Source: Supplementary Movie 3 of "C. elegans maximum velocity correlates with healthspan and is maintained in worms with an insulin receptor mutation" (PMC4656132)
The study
The authors measure how fast individual C. elegans move through adult life, in wild type and in insulin-signalling mutants, and ask whether movement assays done on bacterial food measure the ability to move or the response to food.

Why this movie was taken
It is the wild-type (N2) example for the on-food motility assay; companion movies show daf-2(e1370) insulin receptor mutants with and without RNAi against the odorant receptor odr-10. The worm was grown on NGM agar seeded with OP50 bacteria. On day 2 of adulthood it was picked singly onto a fresh NGM plate with OP50 and filmed immediately, continuously for 10 min. Single panel, greyscale, no fluorescent marker. Playback is 10x faster than real time. If the worm left the field of view, the plate was moved by hand to follow it, so a sudden change of the whole field is the plate being moved. No clock or scale bar is visible in the first and last frames.

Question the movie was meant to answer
How does a young adult wild-type worm move over 10 min after being placed on bacterial food?

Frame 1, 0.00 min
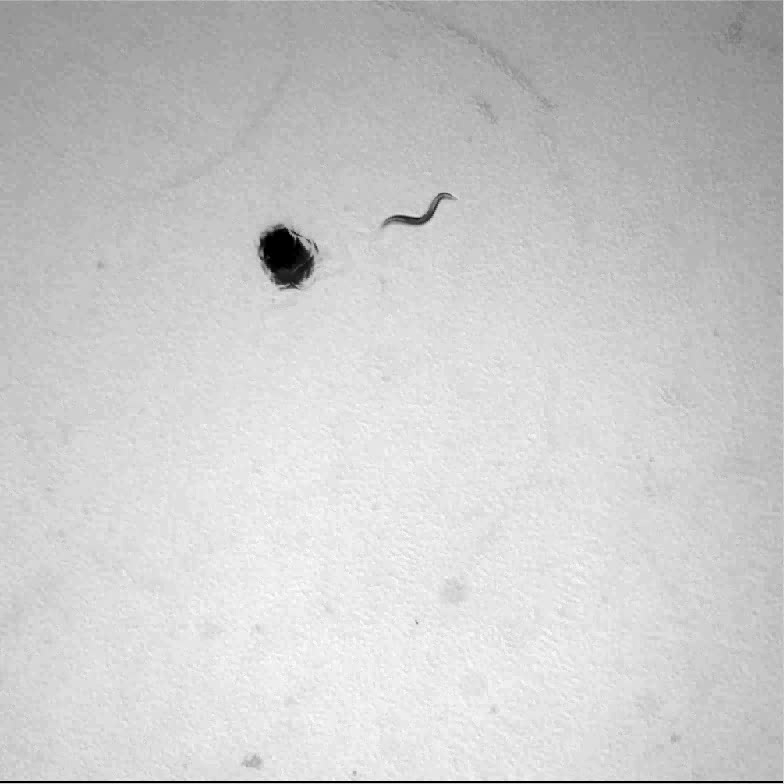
A young adult hermaphrodite lies on an agar surface seeded with bacteria, which are both its food and a signal that controls how much it moves. From other work, the worm crawls on its side: cholinergic motor neurons contract body-wall muscle on one side, GABAergic neurons relax the opposite side, and stretch feedback passes each bend along the body. Command interneurons select forward or reverse crawling. Food acts on top of this circuit: dopaminergic neurons feel the bacterial lawn and slow crawling, serotonin favours staying to feed, and AWA neurons smell diacetyl, a bacterial odour, through ODR-10. Fed worms alternate between roaming and dwelling.

The movie therefore tests what the worm chooses to do on food as well as what its muscles can do. A slow worm here need not be a weak one.

At the start the worm holds a smooth S-shaped posture with alternating bends, so its muscles are contracting in the ordinary crawling pattern, with no coiling or kinking. Its dark trunk is probably the granule-filled intestine, perhaps with eggs. It has just been picked, and handling often provokes a brief bout of faster movement. One frame cannot show whether it is moving, or which way, and neither tapered end is clearly the head.

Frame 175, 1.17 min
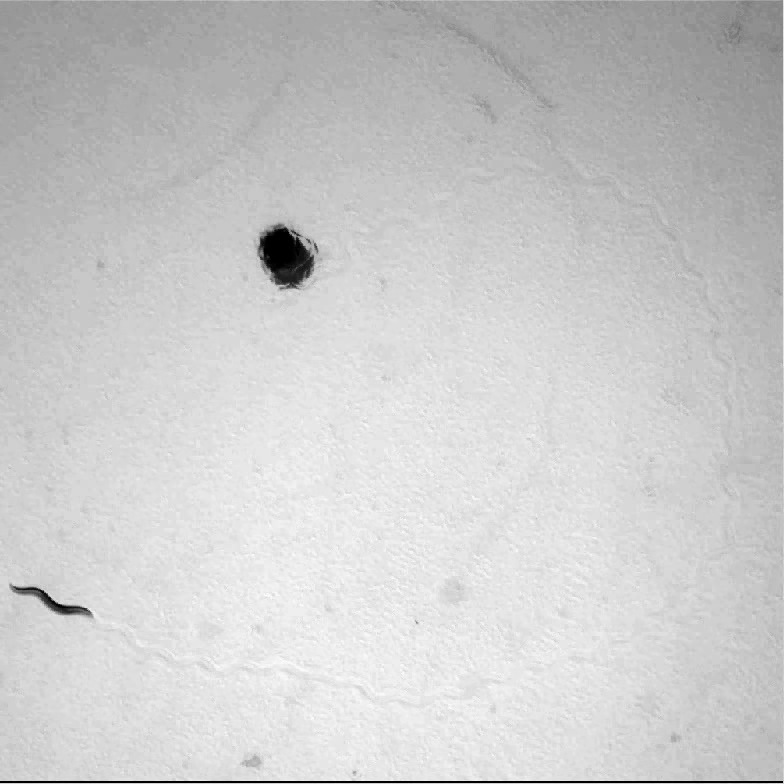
The worm is on a sustained forward run, not settling to feed. In 70 s it travels about 15 body lengths, roughly 0.2 per second (near 0.2 mm/s if it is about 1 mm long), in a wide arc around the plate. The end that pointed away from the dark object at the start leads, so that end is almost certainly the head, because reversals are usually short.

Its body keeps a shallow travelling wave and leaves a narrow, wavy track in the lawn or agar. The tail follows the head's path with little sideways slip, so muscle force is converted efficiently into thrust. Progress dips briefly but never stops, and no long reversal appears. The consistent bend of the path probably reflects a small dorsal or ventral steering bias.

In other work, feeding worms crawl much more slowly. Recent picking probably overrides food-induced slowing here, although spontaneous roaming would look similar. Either way, the capacity for fast crawling is intact.

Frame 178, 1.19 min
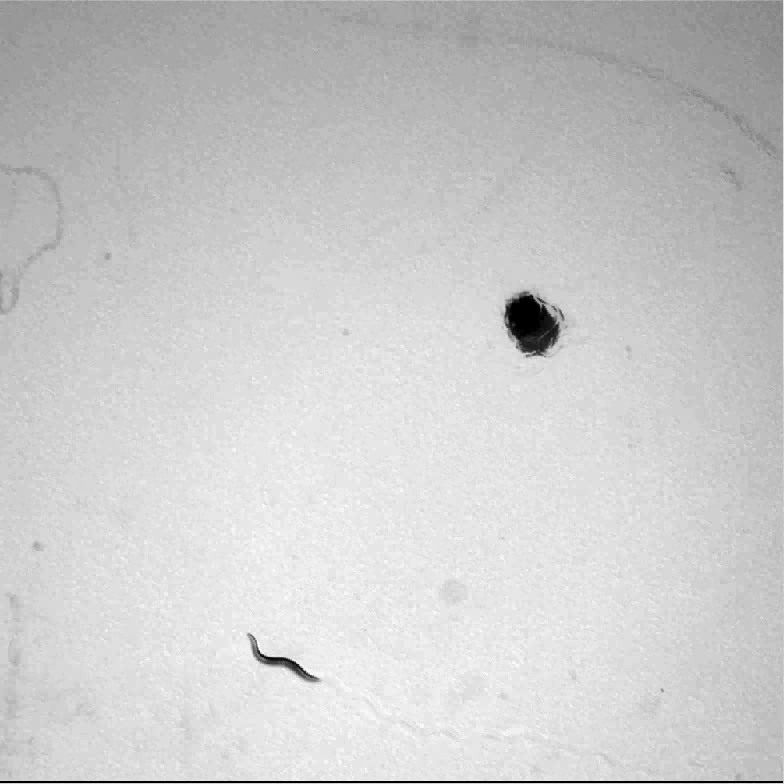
The worm keeps crawling forward at about its earlier pace, and the large jump across the field is the plate being moved by hand. Measured against the dark object on the agar, both head and tail advance only about a fifth of a body length in roughly one second, and the fresh track still runs out behind the tail.

The head has swung toward the inside of the worm's wide arc while the trunk follows the existing path. Head and neck motor neurons are probably starting the next bend, which will then pass backward along the body. One swing cannot separate ordinary undulation from a real turn, though its direction fits the earlier steering bias.

In other work, a sharp plate tap excites touch receptor neurons and often triggers reversal. No reversal is visible here, so the shift was probably too gentle to switch the command circuit, although a delayed response, or a rise in arousal that prolongs fast crawling, remains possible.

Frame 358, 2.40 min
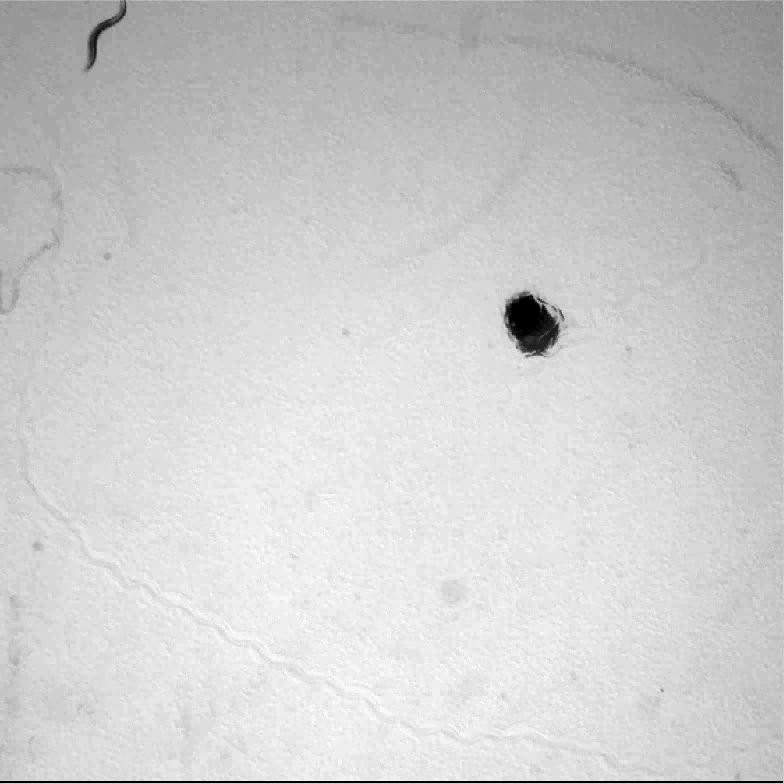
The worm breaks its forward run with a short reversal near 1.5 min, then almost stops before recovering its pace. It first covers about two body lengths in 12 s. It then backs up roughly 0.4 lengths in under 3 s, tail first along its fresh track, and sets off again with the head hooked to the inside of its arc, which turns the body axis 15-20° that way. From about 1.66 to 1.79 min it barely advances while the head sweeps from side to side, and it leaves with the axis turned about 50° further inward. Its pace then climbs back to about 0.2 lengths per second near the edge of the view.

The command circuit probably switched briefly to reverse and then back to forward, without an omega bend. The orderly bends and full recovery argue against muscle fatigue. The reversal comes about 18 s after the plate shift, late for a touch response, so it was probably spontaneous or food-related. The near-stop could be a feeding pause or head-sampling of the bacteria, but no pumping can be seen and the worm does not settle into dwelling. The path keeps curving the same way, so the steering bias survives both interruptions.

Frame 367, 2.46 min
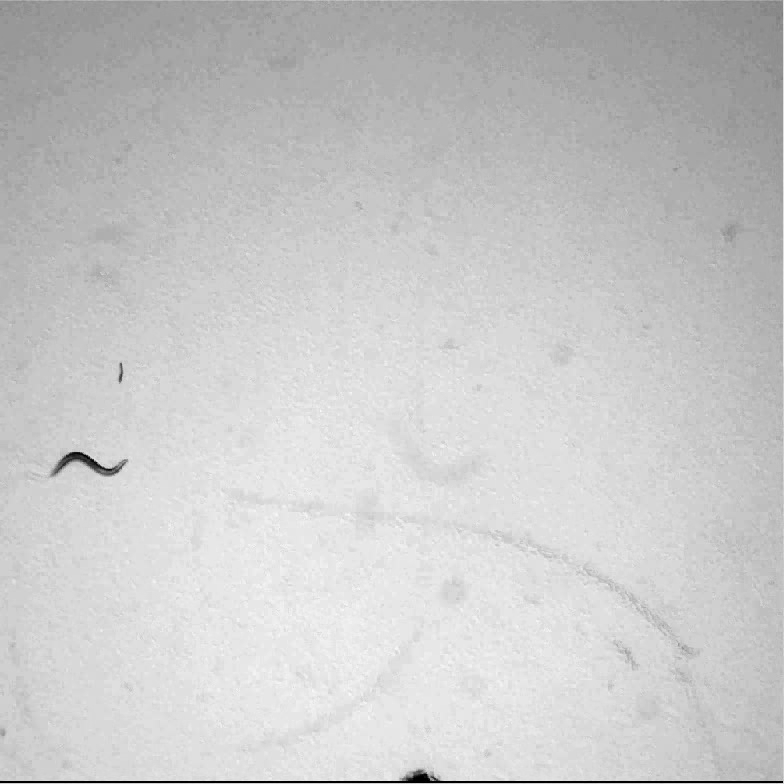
The worm crawls forward faster while tightening its turn, veering without a reversal or deep omega bend. Measured against the dark object, head and tail each advance a little over one body length in about 4 s, near 0.3 lengths per second, against about 0.2 in its earlier brisk running. Its body axis swings roughly 50° toward the inside of the arc; the plate is shifted again but does not rotate, so the worm really turned.

The trunk still carries about one full wave of alternating bends, so the wave generator keeps running while the turn is laid on top. Probably the head and neck motor circuit, including SMB and SMD neurons in other work, bends more strongly toward one side and the body follows.

The speed-up strengthens the case against fatigue and settled dwelling. Vibration from the plate shift may have aroused the worm, but it was already recovering its pace, so spontaneous roaming fits too.

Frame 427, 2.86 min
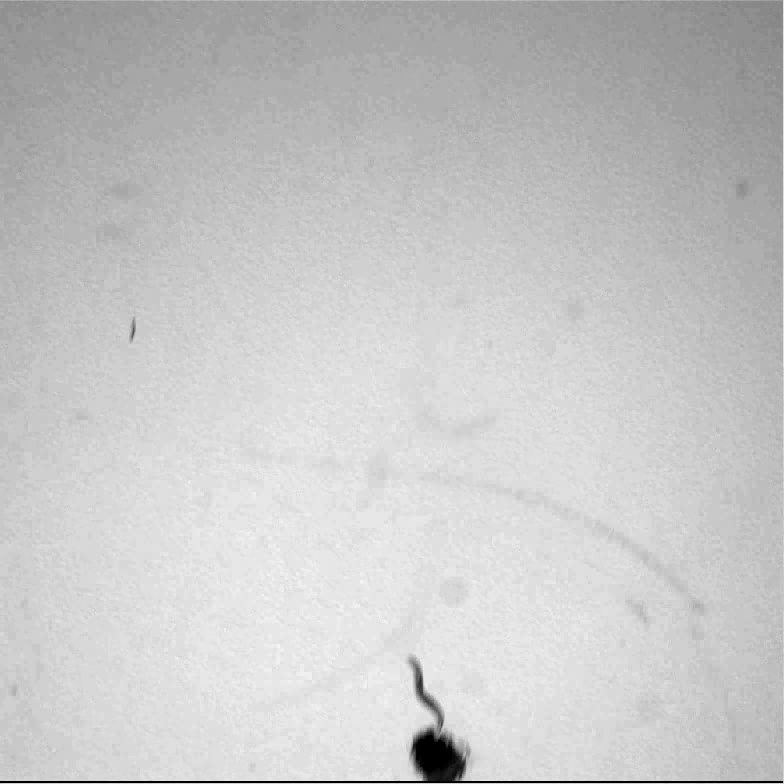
The worm keeps running forward and curving to one side, but the fast burst fades. Allowing for the final plate movement, it covers about five body lengths in about 24 s: near 0.3 per second for the first 8 s, briefly about half that, then roughly 0.2. Forward drive therefore seems to fluctuate over seconds without the worm switching to dwelling.

Its path turns by roughly 70° over several body waves. The fresh track stays single and wavy, with the tail following the head and no sign of a reversal or omega bend. Probably a small, persistent dorsal or ventral bias in head bending is steering while the body wave continues.

The head has now reached the edge of the large dark object, although blur in this frame hides whether they touch. If it is a solid obstacle, nose-touch neurons (ASH, FLP and OLQ in other work) could trigger a reversal or head withdrawal; neither is visible yet.

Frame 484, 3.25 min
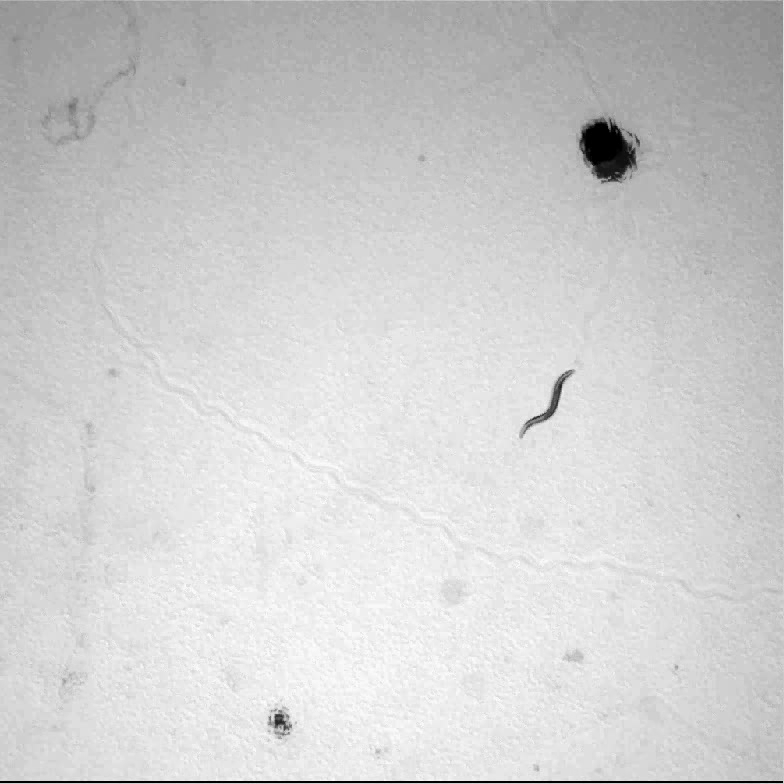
The worm crawls straight over the dark object without reversing, pulling back its head or veering away. Its body stays visible against the object as first the head and then the tail clear the far side. The object is therefore no real barrier, and my earlier suggestion of a solid obstacle looks wrong; it may be a flat deposit or a mark under the surface. If nose-touch neurons responded at all, their signal did not switch the command circuit from forward to reverse.

The worm covers about four body lengths in 23 s. It goes at roughly 0.15 per second while crossing, then nearer 0.2, so any slowing is slight and within its earlier fluctuations. Food-induced slowing still has not settled it into dwelling after more than three minutes.

Past the object, the worm's path bends by about 45° over several body waves, to the same side as before. The gradual curve, with a normal S-shaped posture, again favours a small, lasting bias in head bending over a discrete omega turn. It now heads toward an older wavy track, probably its own, which fits looping roaming.

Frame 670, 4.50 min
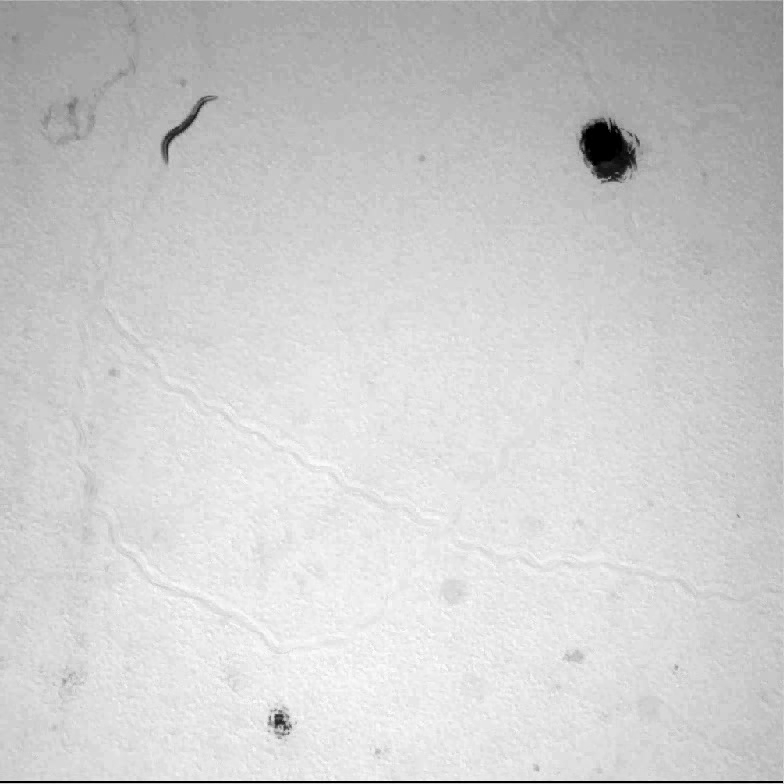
The worm roams on without settling to feed, covering about 11 body lengths in 75 s. Its pace drops from roughly 0.17 to 0.12 lengths per second around the turn, then recovers to 0.15-0.17. That is somewhat below its earlier brisk running, but the recovery makes fatigue or a steady slide into dwelling unlikely. Fading arousal from handling could contribute.

Its heading swings by nearly 180°, to the same side as before. Near 3.7 min the head hooks sharply inward, and the track keeps a corner of about 60°, so head motor neurons probably added a discrete deep bend to the lasting bias. My emphasis on a gradual bias alone was therefore too simple. The corner has no spur and the body never folds into an omega, so this looks like a turn made during forward crawling.

The worm crosses the older track twice without following it. Whatever cues the groove offers do not capture its steering, and looping roaming fits better than trail-following.

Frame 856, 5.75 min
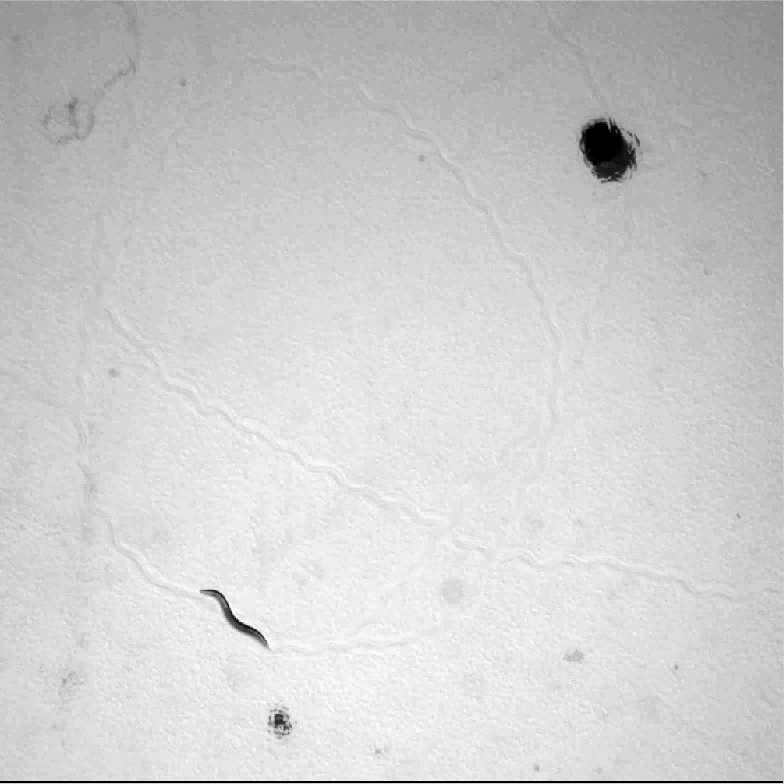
The worm keeps roaming, and its path has now closed into a loop. The same end leads as it covers about 12 body lengths in 75 s, turning roughly 270° to the same side as before. Forward drive fluctuates strongly: the worm nearly stops for 2-3 s near 4.57 min, runs at about 0.2 lengths per second and briefly near 0.3, almost stops again near 5.33 min, then goes on at 0.13-0.17. Neither stop becomes a reversal. At the second, the head sweeps from the inside to the outside of the loop while the tail holds still, perhaps a brief food-related pause, and crawling resumes at once. Neither fatigue nor a settled switch to dwelling explains this well. The lasting bias in head bending remains the simplest explanation for the circling.

The worm cuts steeply across the older wavy track, then meets its own earlier path at a shallow angle and follows it for about two body lengths, including the sharp corner. My statement that grooves do not capture its steering was too broad. Probably the groove guides the body mechanically when the headings nearly match; bacterial or chemical cues, or a repeated turn by coincidence, are possible. Guidance could also reproduce this corner without a new deep head-bend command.

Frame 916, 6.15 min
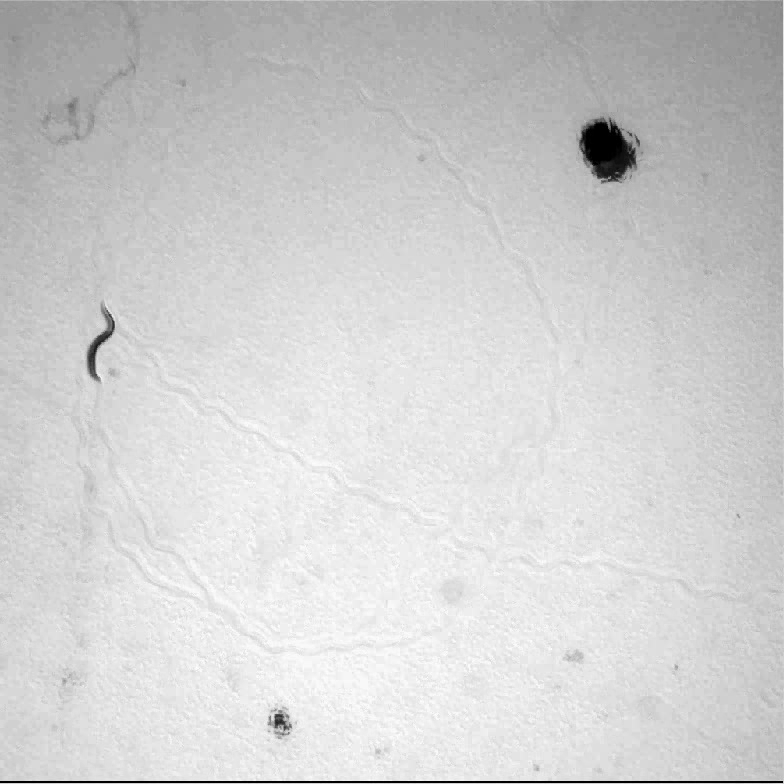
The worm keeps roaming forward but leaves its own earlier groove, so that groove guided it only briefly. It had been lying along the old track. Its head then swung to the inside of the loop and the trunk followed, cutting a fresh track that runs roughly parallel to the old one. My mechanical-guidance idea therefore needs limiting: a groove may deflect the body when headings match, but an ordinary head bend can lift the worm out of it, and chance overlap remains plausible.

The heading turns another 40-50° to the same side over several body waves, with no reversal or omega bend, so the lasting bias in head bending probably still sets the course.

The worm covers just over three body lengths in 24 s, near 0.14-0.17 per second and then about 0.11 in the last 4 s, within its earlier fluctuations. It has not settled into dwelling after six minutes on food. The head has just reached the end of the older diagonal track, and whether it will follow that track is not yet clear.

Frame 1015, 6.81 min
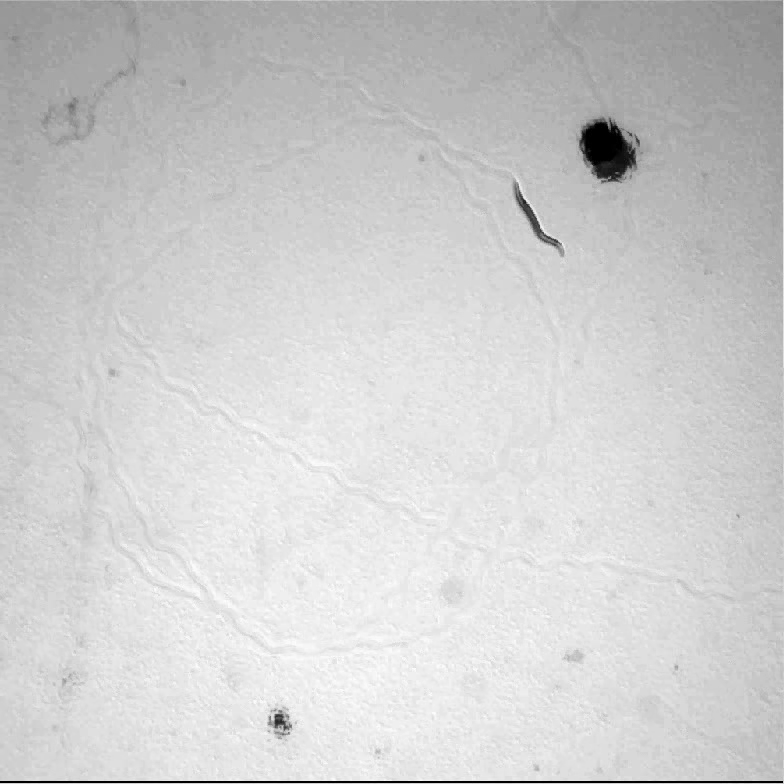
The worm is still roaming, starting another circuit of its loop at a steady pace rather than settling to feed. It covers about six body lengths in 40 s, mostly near 0.15-0.19 per second, rising briefly to about 0.2 and easing to about 0.13 as it turns. Nearly seven minutes on food have not produced lasting slowing. In other work, recordings of roaming and dwelling begin 10 min after transfer, because handling can still affect movement before then (PMC2762077). Spontaneous roaming and lingering arousal from picking therefore cannot yet be told apart.

Its heading swings about 150° to the same side, with the head leading and no reversal or omega bend visible. Most of this is gradual, but the final 30° comes within about 6 s, so head motor neurons probably vary the strength of a lasting bias.

The worm ignores the diagonal track. It then meets an older arc of its own and overlaps it for about a body length before leaving to the outside. Grooves may nudge the body briefly, but the circling does not depend on them.

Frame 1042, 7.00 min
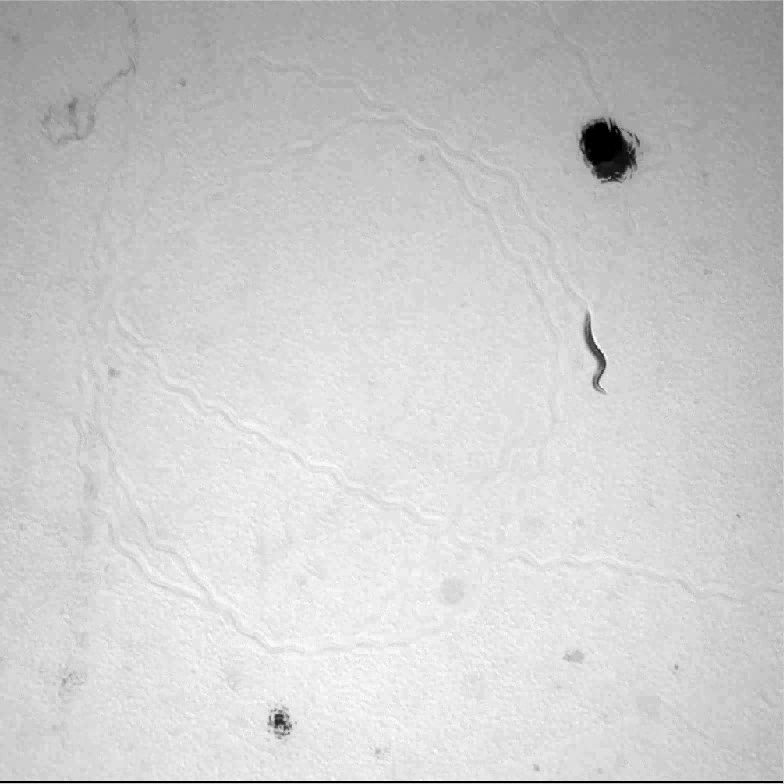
The worm continues its roaming circuit, curving on its own rather than following the older arc. It covers about 1.6-1.7 body lengths in 11 s, averaging near 0.15 per second, so its pace is unchanged despite seven minutes on food. Within this interval it advances unevenly: it eases briefly at the start and for about 3 s near 6.94 min, then picks up. Both lulls coincide with the head swinging toward the inside of the loop, so they may belong to the steering stroke rather than to food sensing, although two examples cannot establish that.

The head swings back outward between and after these inward strokes while bends continue along the trunk. The body axis nevertheless turns about 20° inward, as expected if a biased head oscillation is steering ordinary forward crawling. The fresh track lies just outside the older arc and roughly parallel to it without rejoining, strengthening the case that an internal bias, rather than groove guidance, sustains the circling.

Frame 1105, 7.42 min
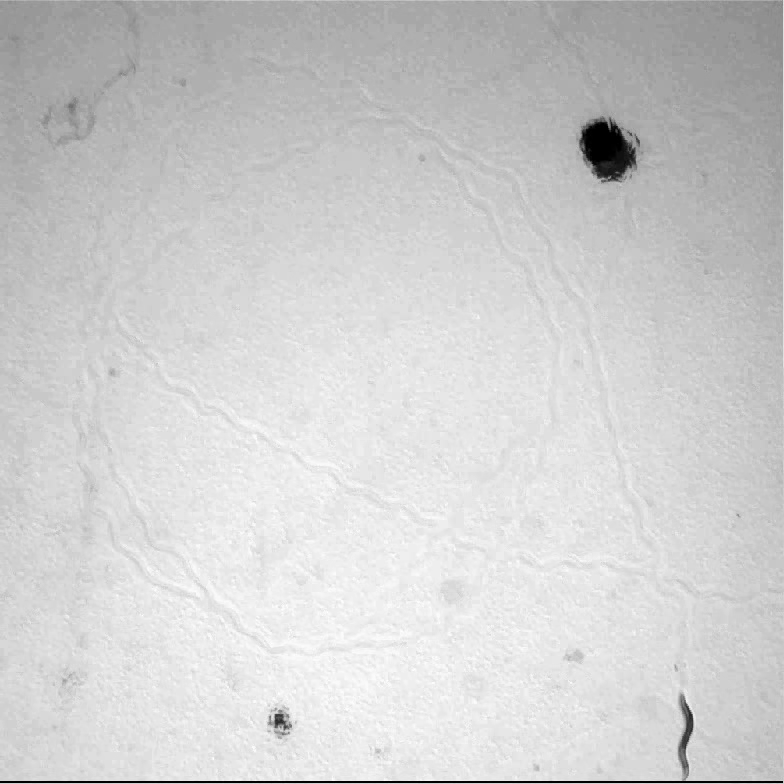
The worm keeps roaming but temporarily stops circling, running outward from its loop instead of curving back. It covers about 4.5 body lengths in 25 s, averaging near 0.18 per second and briefly quickening to about 0.2 near the older crossing track, so food is still not settling it.

The head hooks outward twice. Near 7.14 min it does so most of a body length before it reaches the track, so contact with the groove did not start that swing, and a quick inward stroke follows. Near 7.24 min it hooks outward again just as it meets the track; the trunk then overlaps the groove for less than half a length and turns back inward within about 5 s. No reversal or omega bend appears, and its heading ends only about 10-15° further inward than it began.

Head motor neurons probably produced strong outward bends that the inward ones only balanced. The lasting bias I proposed is therefore better seen as a tendency that varies and can be offset, not a constant drive. The first hook looks internally driven, but the groove may have helped produce the second.

